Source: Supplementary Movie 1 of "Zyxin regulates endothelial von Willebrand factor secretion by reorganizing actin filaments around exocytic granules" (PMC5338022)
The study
The authors use live super-resolution imaging of primary human umbilical vein endothelial cells (HUVECs) to examine the final stages of secretion of Weibel–Palade bodies (WPBs), granules that store von Willebrand factor (VWF), and test what a focal adhesion protein and actin do in it.

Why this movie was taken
It compares two fluorescent WPB markers in the same cell. HUVECs express GFP-VWF (green; VWF is the main WPB cargo) and mCherry-PSL-lum (magenta; the luminal part of P-selectin fused to mCherry). According to the text, cells were stimulated with forskolin, which raises cAMP, and imaging began about 5 min later. One WPB is followed. Left panel: PSL-lum in grey; middle: VWF in grey; right: merged colours. High NA TIRF-SIM (about 84 nm resolution) shows only signal close to the plasma membrane at the coverslip. 30 frames, 3 s apart; printed clock 00:00 to 01:27 (min:s). Scale bar 0.5 µm.

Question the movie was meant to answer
How do the two markers of the same granule compare in shape, position and brightness over time in a stimulated cell?

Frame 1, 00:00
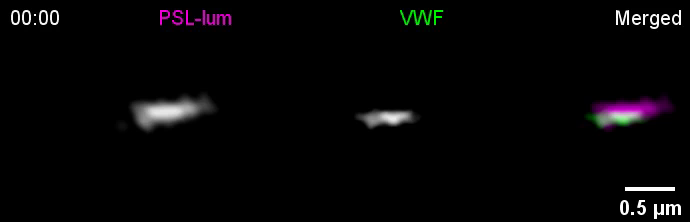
The endothelial cell keeps VWF ready in Weibel–Palade bodies, rod-shaped granules whose acidic lumen packs VWF multimers into parallel tubules that give the organelle its cigar shape. In other work, raised Ca2+ or cAMP (forskolin raises cAMP) mobilises granules anchored in the cell cortex for docking and fusion [PMC8717947], and forskolin is among the agonists that strongly recruit actin rings to exocytosis sites [PMC6166140]. After fusion, the lumen neutralises, the tubules unfurl and VWF is released, in some cases helped by an actomyosin coat that squeezes the granule. The two markers report different cargo behaviour: GFP-VWF follows the large, structured multimer, while mCherry-PSL-lum is a lumenal protein without its membrane anchor and could escape more easily through a pore. GFP is also dimmed by acid and mCherry much less so, so a GFP rise could signal a lumen opening to the outside.

About five minutes into forskolin, this granule lies within the thin layer next to the basal membrane and is still elongated, with PSL-lum spanning roughly 0.9 µm and VWF about 0.65 µm. Both cargoes are retained and overlap, which suggests an unfused granule, though one frame cannot prove it. VWF sits slightly to one side of PSL-lum; this may reflect uneven packing, but movement between exposures or channel misregistration could also produce it.

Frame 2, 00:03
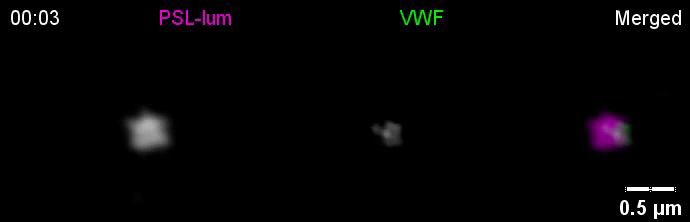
Within 3 s the granule has gone from a rod to a compact, rounded body lying near one end of where the rod was. PSL-lum now fills a body about 0.45 µm across, shorter but also wider than the rod. That widening favours true rounding over a rod simply tipping end-on, though tilting could contribute. In other work, Weibel–Palade bodies collapse from rod to spheroid within 30–200 ms of a fusion pore opening, as their VWF tubules lose order [PMC4169479], so fusion through a narrow pore is one candidate; rounding of a granule that is still closed is the other.

The brightness favours a lumen that is still closed. Neutralisation should brighten GFP, yet VWF falls to under a third of its total signal and contracts to a faint, irregular clump about 0.3 µm across at one side of the PSL-lum body, while PSL-lum keeps nearly three-quarters of its signal. A brief flash could have fallen between frames, some VWF may have left, or part of the granule may have moved deeper, where the shallower field exciting GFP would dim VWF more.

VWF now lies on a different side of PSL-lum, so fixed channel misregistration cannot by itself explain the earlier offset.

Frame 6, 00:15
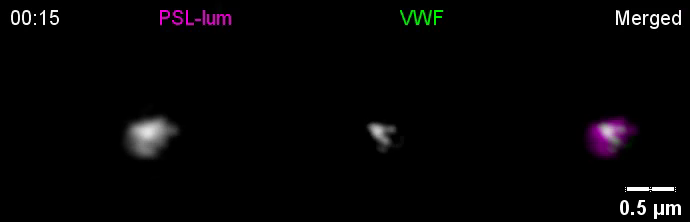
The granule stays in its collapsed, rounded state for the next 12 s and keeps both cargoes, so there has been no rapid, complete emptying. PSL-lum still fills a body about 0.5 µm across. It dims around 00:09, then recovers and ends with a brighter core, which argues against steady escape through a wide pore.

Inside that body VWF remains a smaller, off-centre clump about 0.35 µm across. It changes from a band to a forked, then V-shaped mass and ends brighter than at 00:03. This fits multimers that have lost their parallel packing and are shifting as a tangle, although movement during acquisition could shape the finest detail. The VWF rise may reflect lumen neutralisation, but PSL-lum also ends brighter, so movement closer to the membrane could contribute. The recovery weakens my earlier suggestion that VWF had already left.

From 00:12 PSL-lum becomes lopsided, with a small protrusion by 00:15; cortical forces or membrane remodelling might deform the granule, but actin is not labelled here.

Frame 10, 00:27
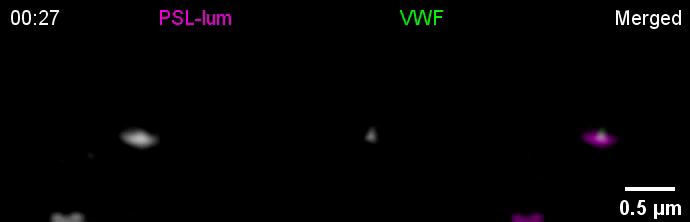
The granule leaves its rounded state and shrinks abruptly. At 00:18 PSL-lum is drawn into several points, and by 00:21 it divides into a bright lobe and a dimmer one, while a VWF arm reaches past its edge. By 00:24 the dimmer lobe has gone, leaving a PSL-lum spindle that measures about 0.4 by 0.2 µm at 00:27.

Both markers lose most of their signal together: between 00:15 and 00:27 PSL-lum falls to about a third, and VWF, after a bright compact peak near 00:21, fades to less than a fifth, a speck about 0.15 µm across. Cargo may have escaped, with VWF preferentially lost, but no spreading cloud or released strand is visible. The granule could instead have tilted or been drawn deeper, where the shallower evanescent field exciting GFP would dim VWF more. In a companion recording from the same study, a forskolin-stimulated granule also goes from rod to sphere and then to a small, dim, lobed body as Lifeact-labelled actin gathers around it, so cortical actin deforming or lifting the granule is plausible here, though actin is unlabelled.

The spindle shape and the joint dimming do not require a pore. PSL-lum structures appearing nearby without detectable VWF may be separate carriers; nothing shows they came from this granule.

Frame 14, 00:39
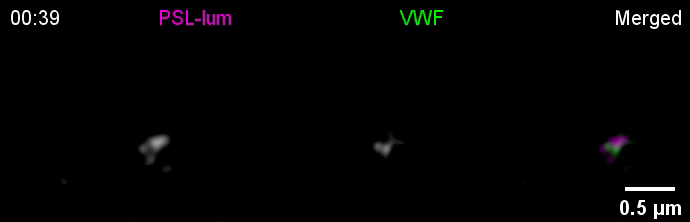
The granule remains near the basal membrane and keeps both cargoes, but it changes shape at almost every 3 s step. At 00:30 PSL-lum dims into two lobes, then by 00:33 recovers as a bright comma with a thin tail. It becomes a short block at 00:36 and a branched body about 0.3 µm across at 00:39. This reversibility argues against lasting fission or progressive emptying. A soft granule deformed by cortical forces or a tumbling one could do this, and motion during SIM acquisition could exaggerate the lobes.

VWF stays small until 00:36, then reappears at 00:39 as a brighter, forked mass about 0.3 µm across. This weakens my 00:27 suggestion of preferential VWF loss; temporary retreat from the evanescent field now fits better. VWF repeatedly sits between PSL-lum lobes or in a PSL-lum notch, so the multimers may exclude the smaller cargo, although offset exposures could mimic this. Fusion remains unproven: no released VWF strand or cloud is visible.

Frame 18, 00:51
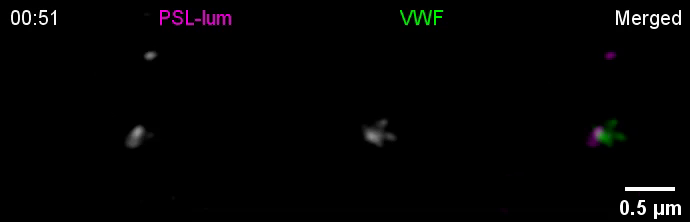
The balance between the two cargoes has reversed: VWF, earlier a clump inside a larger PSL-lum body, now reaches beyond it. At 00:42 VWF brightens into a three-armed mass while PSL-lum shrinks and dims. VWF then drops to less than half by 00:45 and recovers only slightly at 00:48, before spreading at 00:51 into an irregular star about 0.33 µm across, with arms pointing away from a PSL-lum oval about 0.28 µm long.

Retreat from the membrane should dim both markers, and GFP more, so depth alone cannot explain these opposite changes, and my 00:39 explanation now looks incomplete. A granule with unevenly packed cargo that tumbles, presenting VWF-rich and PSL-lum-rich parts in turn, could do it, as could motion between exposures. A neutralised lumen with loosening multimers and some PSL-lum loss would fit fusion, but a VWF rise that reverses within 3 s is not what a lasting neutralisation would give, and no VWF string has formed.

PSL-lum appears as two separate bodies at 00:45 but as a single short rod by 00:48, so lasting fission is not supported. VWF-free PSL-lum spots nearby come and go between frames and cannot be traced to this granule.

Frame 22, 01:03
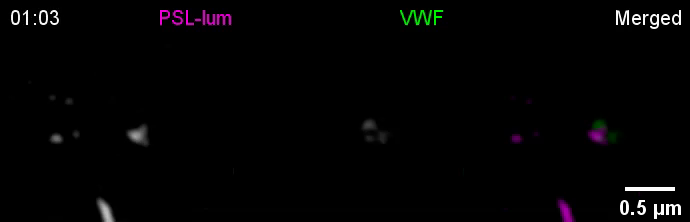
The granule still holds both cargoes, but they now occupy complementary spaces, with PSL-lum mostly lying around the VWF rather than mixed with it. PSL-lum curves into a crescent beside the VWF at 00:54, then breaks into three lobes around a gap at 00:57, and VWF sits in that gap. This supports the idea that the tangled multimers exclude the smaller protein and push it to the periphery, although the gap is only about 0.1 µm, close to the resolution limit, and offset exposures could contribute.

PSL-lum brightens strongly at 01:00 as a two-lobed base with a fainter extension, then becomes a triangle about 0.2 µm across. That recovery weakens my 00:51 suggestion of PSL-lum loss. VWF falls by more than half in one step after 00:51, then stays nearly level, ending at 01:03 as three faint patches at the PSL-lum edge. A single drop followed by a plateau fits reorientation or a shift in depth better than steady loss or bleaching; no released string is visible.

A VWF-free PSL-lum rod appears nearby at 01:03, possibly a tubular carrier, with no visible link to this granule.

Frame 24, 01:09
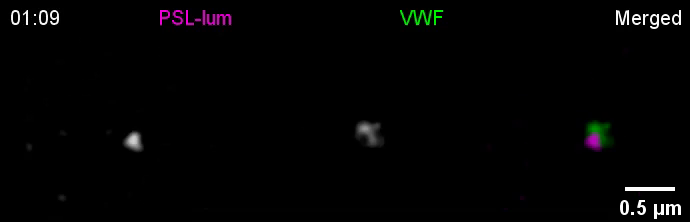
The granule's two cargoes have separated into adjoining domains, with only slight overlap. At 01:06 PSL-lum flattens into a dim oval about 0.26 µm long, while VWF's three patches give way to one faint wedge with a thin tail beside it. By 01:09 PSL-lum is a bright, compact triangle about 0.2 µm across, and VWF has brightened into a bracket nearly 0.3 µm wide that wraps two of its sides.

This supports mutual exclusion, but corrects my 01:03 picture of PSL-lum being pushed to the periphery, since VWF now lies outside. A compartment holding PSL-lum beside a loosened VWF tangle is plausible, though tumbling or motion between exposures could contribute.

VWF total signal stays level at 01:06, then roughly triples at 01:09, while PSL-lum dips and then rises by about 60%. The recovery weakens lasting VWF loss. A granule moving toward the membrane would brighten both markers, and GFP more because its evanescent field is shallower, so this is a simple explanation; GFP unquenching in a lumen that is starting to open would also favour VWF. Fusion remains unproven, with no VWF string visible. The nearby PSL-lum rod vanishes within 3 s, consistent with a separate mobile carrier.

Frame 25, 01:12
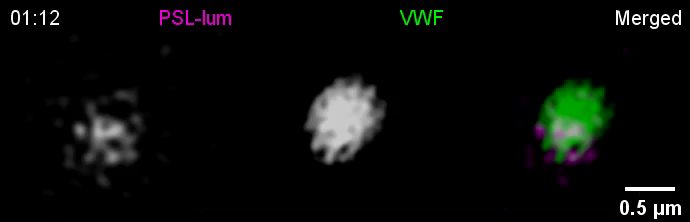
The granule has very probably opened to the outside between 01:09 and 01:12. Within one 3 s step VWF changes from a faint bracket to a bright, ragged body about 0.8 by 0.9 µm, and its total signal rises about twentyfold. PSL-lum's compact triangle breaks into dim patches scattered over roughly 0.6 µm; each patch is fainter than the triangle, but together they carry more than six times its signal, about as much as the whole rod at 00:00.

Much of the PSL-lum was therefore still in the granule and mostly outside the thin evanescent layer, so the earlier shrinkage was not simply cargo loss, and movement into that layer helps to brighten both markers. Movement alone explains less well why VWF now exceeds its rod-stage signal about sevenfold while PSL-lum only matches it. Entry of the extracellular medium would neutralise the lumen, unquench GFP and let VWF tubules lose order and swell, while the smaller PSL-lum starts to scatter.

VWF expands mostly to one side of its former position, perhaps away from the pore or into less confined space, and remains a coherent mass rather than a string. Its fringed edge and PSL-lum's speckling may be exaggerated by motion during SIM acquisition.

The lumen was probably closed until now, so the rounding at 00:03 and the small, changing forms that followed more likely reflect deformation, tumbling or movement in depth, and the apparent cargo exclusion is less secure.

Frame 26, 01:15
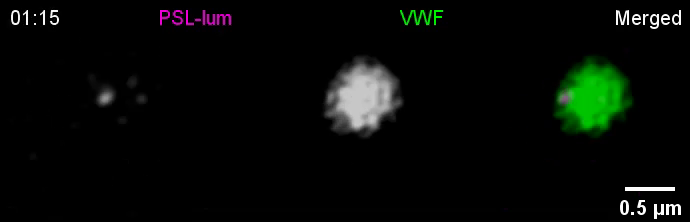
The granule now behaves like an opened compartment that loses its small cargo quickly and its large cargo slowly. Within 3 s PSL-lum falls from scattered patches to one spot about 0.17 µm across and a few faint specks, while VWF stays bright and fills a body about 0.8 µm wide. Retreat from the membrane would dim VWF too, and neutralisation should barely affect mCherry, so PSL-lum escape is the best explanation. This strengthens the 01:12 fusion reading and suggests its speckling was partly cargo leaving during acquisition.

VWF becomes rounder without growing further, so most swelling fitted within the previous step. The multimers are probably too large or entangled to leave as fast, whether held by granule membrane or as a mass at the cell surface. The body's centre shifts by nearly 0.3 µm, perhaps as VWF relaxes away from its exit site. The remaining PSL-lum spot sits at the VWF edge and may be trapped cargo or a separate carrier.

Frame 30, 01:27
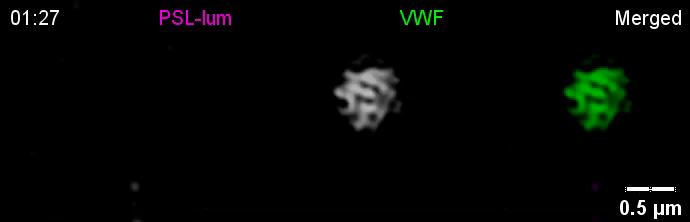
The opened granule has lost its PSL-lum, but much of its VWF stays at the site at least 15 s after the probable fusion. The last PSL-lum spot in the VWF body is gone by 01:18, so the small cargo cleared within about 9 s; the spot was probably late-leaving cargo, though a departing carrier remains possible. The later PSL-lum specks lie mostly away from the VWF and do not persist.

VWF changes more slowly. Its body stays about 0.8 µm wide through 01:24 while gaps open within it and its total signal slips by only about 15% from 01:15. Then in the single step to 01:27 it loses nearly 40%, and shrinks to about 0.65 µm, leaving curved bands around dark gaps. This fits a loosening tangle that is beginning to shed or lose VWF from the layer near the membrane. Bleaching could account for the slow decline but not easily for the sudden drop, for which retreat in depth is the main alternative; SIM reconstruction can exaggerate the bands. Without a granule-membrane marker, VWF still inside the opened granule cannot be told from VWF lying outside it. No string is visible, and actin's contribution, unlabelled here, remains open. In this granule PSL-lum reports rapid escape of small cargo, whereas VWF reports slower expulsion.

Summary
Endothelial cells store VWF in Weibel–Palade bodies, whose acidic lumen keeps the multimers compact until fusion exposes them to the extracellular medium. From 00:00 to 01:09, this forskolin-stimulated granule stays near the basal membrane holding both cargoes. It goes from a rod (00:00) to a rounded body (00:03–00:15), then to a small, dim, changing form (00:27–01:09). Rounding is a known result of fusion [PMC4169479], but VWF loses over two-thirds of its signal then, so a lumen that is still closed fits better. Two actin-labelled companion recordings show a similar order, rod, sphere, then sudden expansion 18 s and about 1 min later, with actin gathering around the granule in between. That suggests a repeatable sequence rather than random tumbling, and a review describes an actin framework forming before fusion after cAMP-raising agonists [PMC8717947].

Between 01:09 and 01:12 the granule very probably fuses. VWF jumps about twentyfold to a bright body 0.8–0.9 µm across, as expected if neutralisation unquenches GFP and relaxes the multimers. PSL-lum scatters into dim patches whose total rises more than sixfold, back to the level of the rod, so earlier dimming mostly reflected cargo out of the evanescent layer. PSL-lum is almost gone by 01:15 and absent from the VWF body by 01:18. VWF outlasts it, developing gaps, then dimming sharply and shrinking to about 0.65 µm at 01:27. No VWF string appears, and actin is unlabelled.

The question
The movie answers this clearly for one granule. Before fusion, both markers report the same granule but not identical shapes: they overlap with offsets, PSL-lum usually occupies the larger area early on (00:00, 00:27), and VWF sometimes extends beyond it later (00:51). At 01:12 both spread and gain total signal, but VWF becomes a bright, coherent body while PSL-lum breaks into patches fainter than the spot before. They diverge fully by 01:15–01:18, when PSL-lum has dispersed, whereas VWF remains through 01:27. Here PSL-lum loss follows fusion closely and VWF reports slower change in the large cargo. This timing may not be general: in a companion recording, an expanded PSL-lum body persists for more than 30 s. The movie does not establish the exact fusion moment, the pore, complete VWF release or how typical this granule is.

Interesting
1. VWF swells well beyond its pre-fusion outline within 3 s, then does not grow. Multimers may relax almost at once on neutralisation. At 01:12 PSL-lum only matches its rod-stage total while VWF exceeds its own about sevenfold, which favours unquenching over movement alone. Fairly confident of the expansion, less of its true size, since unquenching reveals more VWF and the bright core looks clipped in the display. Test with faster imaging and a pH-insensitive VWF tag, varying extracellular pH.

2. The VWF body's centre shifts about 0.3 µm between 01:12 and 01:15, then hardly moves, while staying coherent. VWF could be relaxing away from its exit site, or the fused granule could be moving. Low confidence in the cause. Test with a granule-membrane marker, a non-permeant VWF antibody and labelled actin, with and without actin inhibition.

3. VWF and PSL-lum sometimes occupy adjoining domains before fusion (00:51, 00:57, 01:09). Packed VWF may exclude smaller cargo. Low confidence: gaps approach the resolution limit and the granule moves. Test with simultaneous two-colour imaging, swapped fluorophores and immuno-electron microscopy.

